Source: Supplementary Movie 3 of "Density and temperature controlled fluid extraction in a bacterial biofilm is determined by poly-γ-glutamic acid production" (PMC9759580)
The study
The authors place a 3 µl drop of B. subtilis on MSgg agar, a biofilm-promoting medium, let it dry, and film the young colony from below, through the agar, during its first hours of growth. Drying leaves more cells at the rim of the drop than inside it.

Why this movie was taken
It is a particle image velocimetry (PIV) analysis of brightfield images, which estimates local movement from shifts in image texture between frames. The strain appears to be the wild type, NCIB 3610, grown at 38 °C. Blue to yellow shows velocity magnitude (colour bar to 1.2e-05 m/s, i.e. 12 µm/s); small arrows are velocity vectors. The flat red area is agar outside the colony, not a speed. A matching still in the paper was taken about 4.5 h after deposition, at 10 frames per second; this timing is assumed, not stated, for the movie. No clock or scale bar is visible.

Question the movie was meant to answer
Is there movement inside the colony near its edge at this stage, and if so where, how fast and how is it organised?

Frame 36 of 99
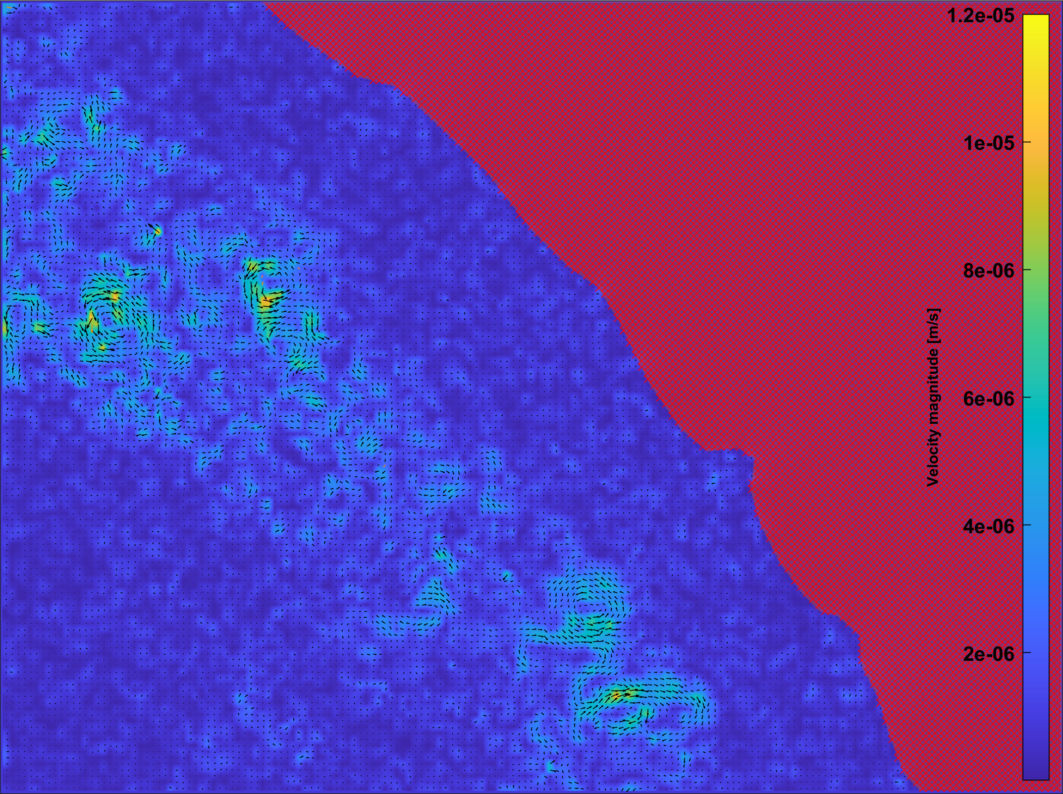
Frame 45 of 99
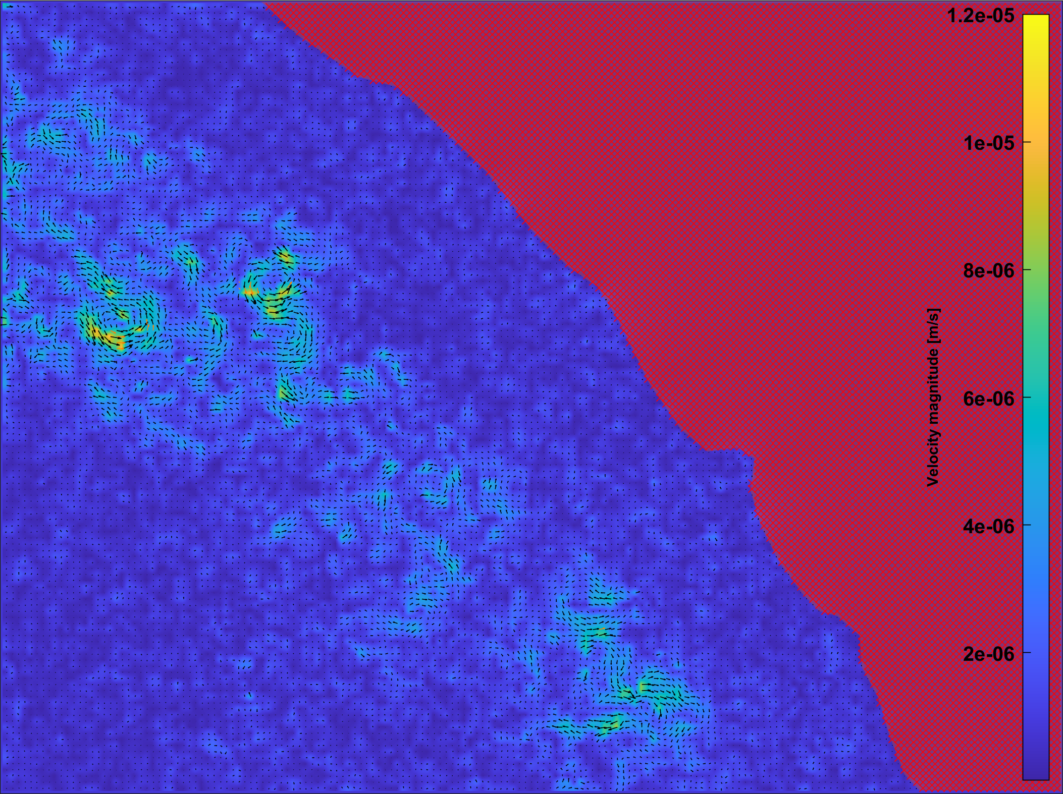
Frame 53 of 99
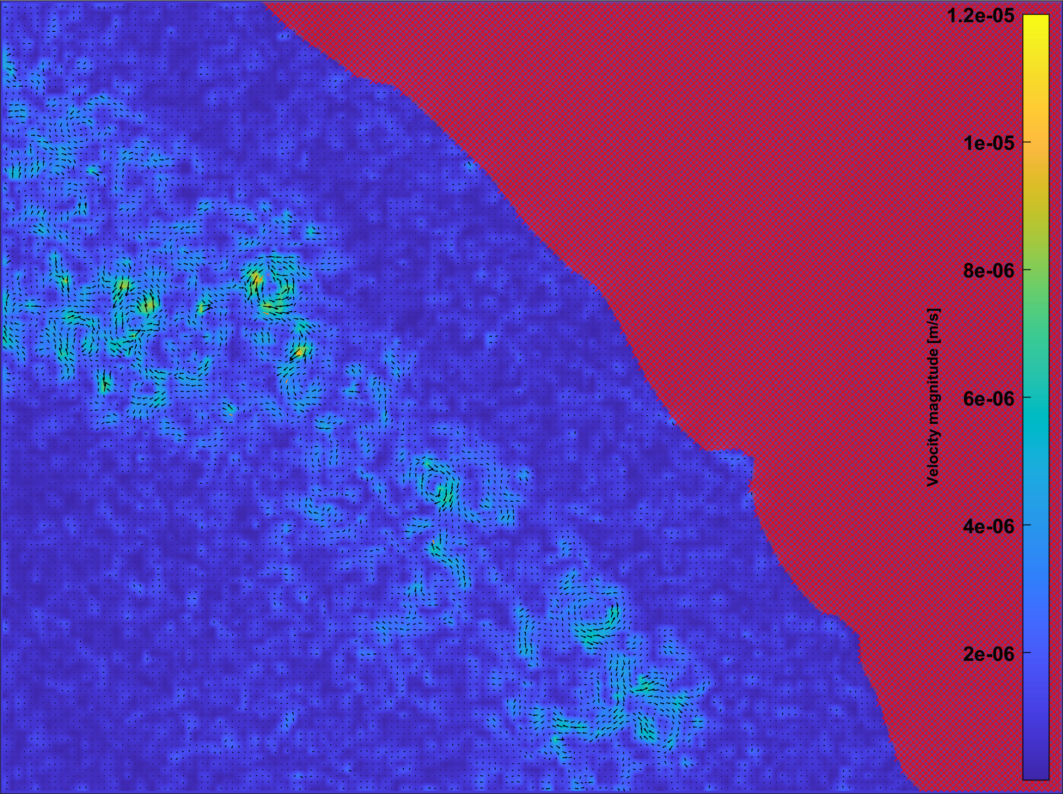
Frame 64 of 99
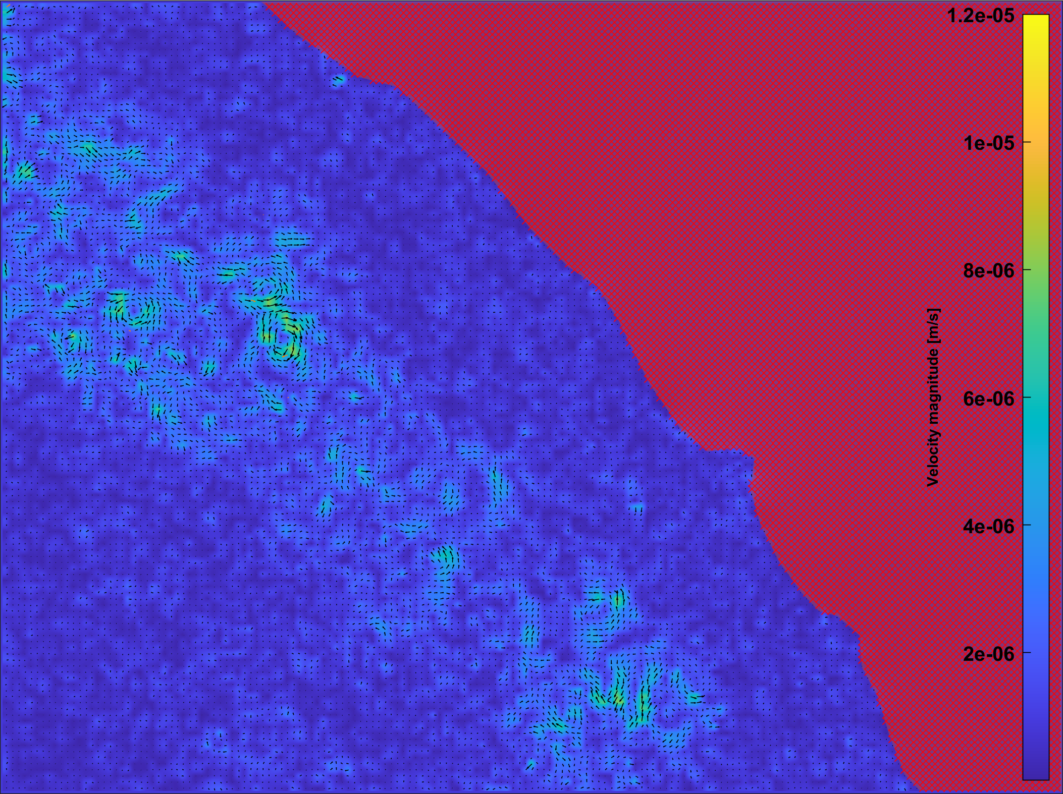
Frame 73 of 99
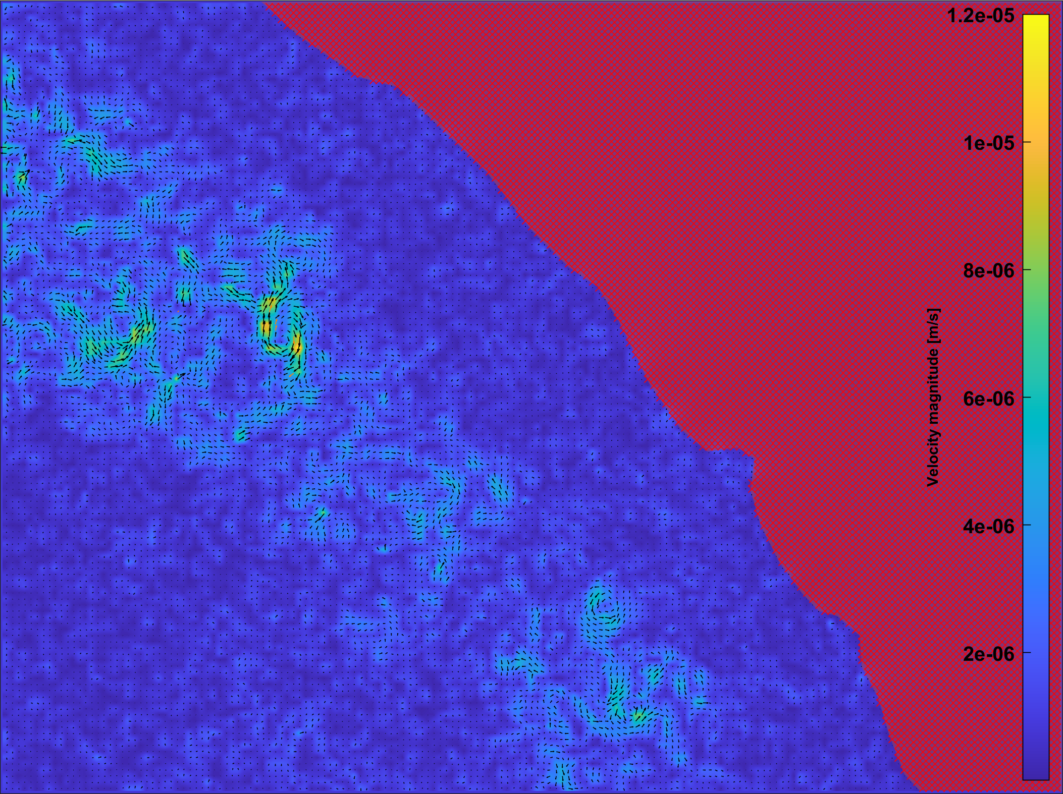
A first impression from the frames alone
A fast spot stays at one place while the vortices around it appear, open and trade places. Seen: a spot near the local speed maximum recurs at nearly the same place in frames 34-53, 64, 71-79 and 82-96. It is in turn a ring flank, an arc, a shared flank, a jet, a junction and a hook. A fast spot at a nearby position in frame 3 may belong to the same site. The notes follow rings, but the speed site looks steadier than any ring. Inference: a local feature (deeper fluid, more motile cells, weaker friction) may set where the drive is strongest, and vortices form on either side of it. An optical window through a static lower layer, or better image texture for PIV, could also fix the spot. Simple flow topology is a further option, because two opposite vortices must share a fast flank.

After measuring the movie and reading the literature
Fast spot borders a slow-moving swirl pair
In one ten-second film of a young Bacillus colony, a fast spot that seemed to stay put while swirls changed around it lies between two opposite swirl centres, the upper of which stays about as still as the spot does.

Two limits first. No raw film of this field was available, so a fixed optical or depth feature cannot be tested; and everything rests on one field, ~10 s long.

A few hours after a drop of Bacillus subtilis dries on agar, cells near the rim swim in swirls in fluid drawn from below. The first reader saw a fast spot that stays while swirls around it form, open and trade places, and suggested that something local fixes it there.

The spot is there. Its time-averaged speed is the colony's highest, near (272,302) px, though the left lobe is almost equal. In frames 34-99 the outer lobe's fastest point is within ~11 um of it in 58% of frames; at other times it sits on other flanks, and it is weak before about frame 30. Random fields with the same correlations seldom match the rebuilt flow (p 0.007-0.026), but the site was chosen afterwards, the left lobe is mostly marginal, and scores from directly decoded speed lie near the random 95th percentile.

The contrast with the swirls is weaker than stated. The upper, anticlockwise vorticity core scatters by 5.7 px, against 8.9 px for the spot. The lower core is less steady (12 px) and fades late. The average flow is an opposed pair with the spot between, and flow at the spot turns without reversing. The reader is right that the ring opens: it is a jet in frames 76-79. Two opposite swirls must share a fast flank, an option the reader listed, so no driving site is required (~0.6). But the excess over persistence-matched random fields leaves a local anchor possible (~0.2).

Swirls in this field change slowly. Vorticity correlation after ten frames is 0.55-0.66 in three of three lobes, against 0.11-0.17 in one film of the exopolysaccharide mutant decoded the same way and 0.15 in one wide wild-type field measured by a different method. Quiet tissue gives zero. The lower lobe still turns right round, so slow change is not fixity. Holding by small pockets is an inference: it resembles bacteria held by pillars or wells, but speed, age, depth and strain also differ.

The paper reports localised high vorticity and speeds; Fig. 1e and Supp. Fig. 1 are a single map and a histogram. No persistence appears in the passages read. Figs 2-6 and Supp. Figs 3-10 were not opened as images. Longer raw films of several pockets, with film height, would decide.

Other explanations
1. Local anchor under the pocket or spot (deeper fluid, more motile cells, weaker friction): ~0.2. For: global time-mean maximum; exceeds persistence-matched surrogates in 4 of 4 outer-lobe statistics. Against: weak before frame 30; other flanks of the same ring peak as often at times; equal maximum in left lobe; vortex core equally fixed.
2. Optical window or better texture for PIV: ~0.1 for the spot, more for the lobe outline. For: no raw film of this field; in WT Movie 2 mean speed and texture variance correlate at 0.85, though the crop includes a static rim corner that must drive part of this. Against: -0.04 in epsA-O; coherent flow direction over seconds; the spot changes strength within the film.
3. Chance recurrence in a short correlated clip: ~0.1. For: post hoc site, few independent samples, left-lobe statistics mostly marginal. Against: outer-lobe p 0.007-0.026, uncorrected.
4. Repeated frames or colour saturation: unlikely; minimum frame difference 7.9 grey levels, peaks mostly below 12 um/s. Drift: the edge looks fixed in the frames viewed; not measured.

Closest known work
Nearest: PMC6203773 (opened at passages): B. subtilis among pillars forms bound opposite vortices with measured persistence; stability greatest at 60-90 um spacing. Same: neighbouring opposite vortices held in place with fast flow between them. Differs: engineered pillars; larger vortices.
PMC11929451 (opened at passages): small wells give persistent vortices, larger ones reversal and turbulence. Differs: fabricated wells of ~45 um radius.
PMC8112864 (opened at passages): swarmers in 31-90 um wells form single swirls, lost when extracellular material is rinsed out. Differs: artificial wells, mainly Enterobacter.
PMC9200279 (opened at passages): stationary aggregates among swarming B. subtilis; no vortex persistence in what was returned.
PMC4742889 (theory, friction orders vortices) and PMC4613199 (swarm film flow): abstract openings only.
Left as new: only that a slow-moving vortex pair occurs in an unpatterned young colony, once, for ~10 s; its cause is not shown.

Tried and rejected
1. First surrogate run gave no output; rerun with n=150.
2. 'Spot steadier than the vortices': rejected for the upper core (5.7 vs 8.9 px), not for the lower core (12 px, heavy tail).
3. Velocity rebuilt from vorticity matches decoded speed at r 0.86 but is ~1.7-fold low; used for direction and persistence only. The surrogate test also uses it; on decoded speed the outer-lobe scores are lower (2.53, 0.45, 0.70, 0.80 vs 3.04, 0.63, 0.83, 0.95), with no surrogates of their own. Those decoded values sit close to the surrogate 95th percentiles (0.54-0.57 within 20 px, 0.70-0.72 within 30 px, 0.83-0.84 occupancy), so the excess is not secure.
4. Hot spots in Movies 2, 13, 14: time-mean max/mean 1.7-1.8 vs 2.1-2.5 in WT boxes, but WT boxes contain quiet area, which inflates the ratio; likewise |mean vorticity|/rms 2.2-2.9 vs 1.0-1.4.
5. Lobe speed autocorrelation drops to 0.56-0.63 after one frame (noise), decays to 0 by 20 frames.
6. No raw film matching Movie 3 was found; PIV quality at the spot untestable.

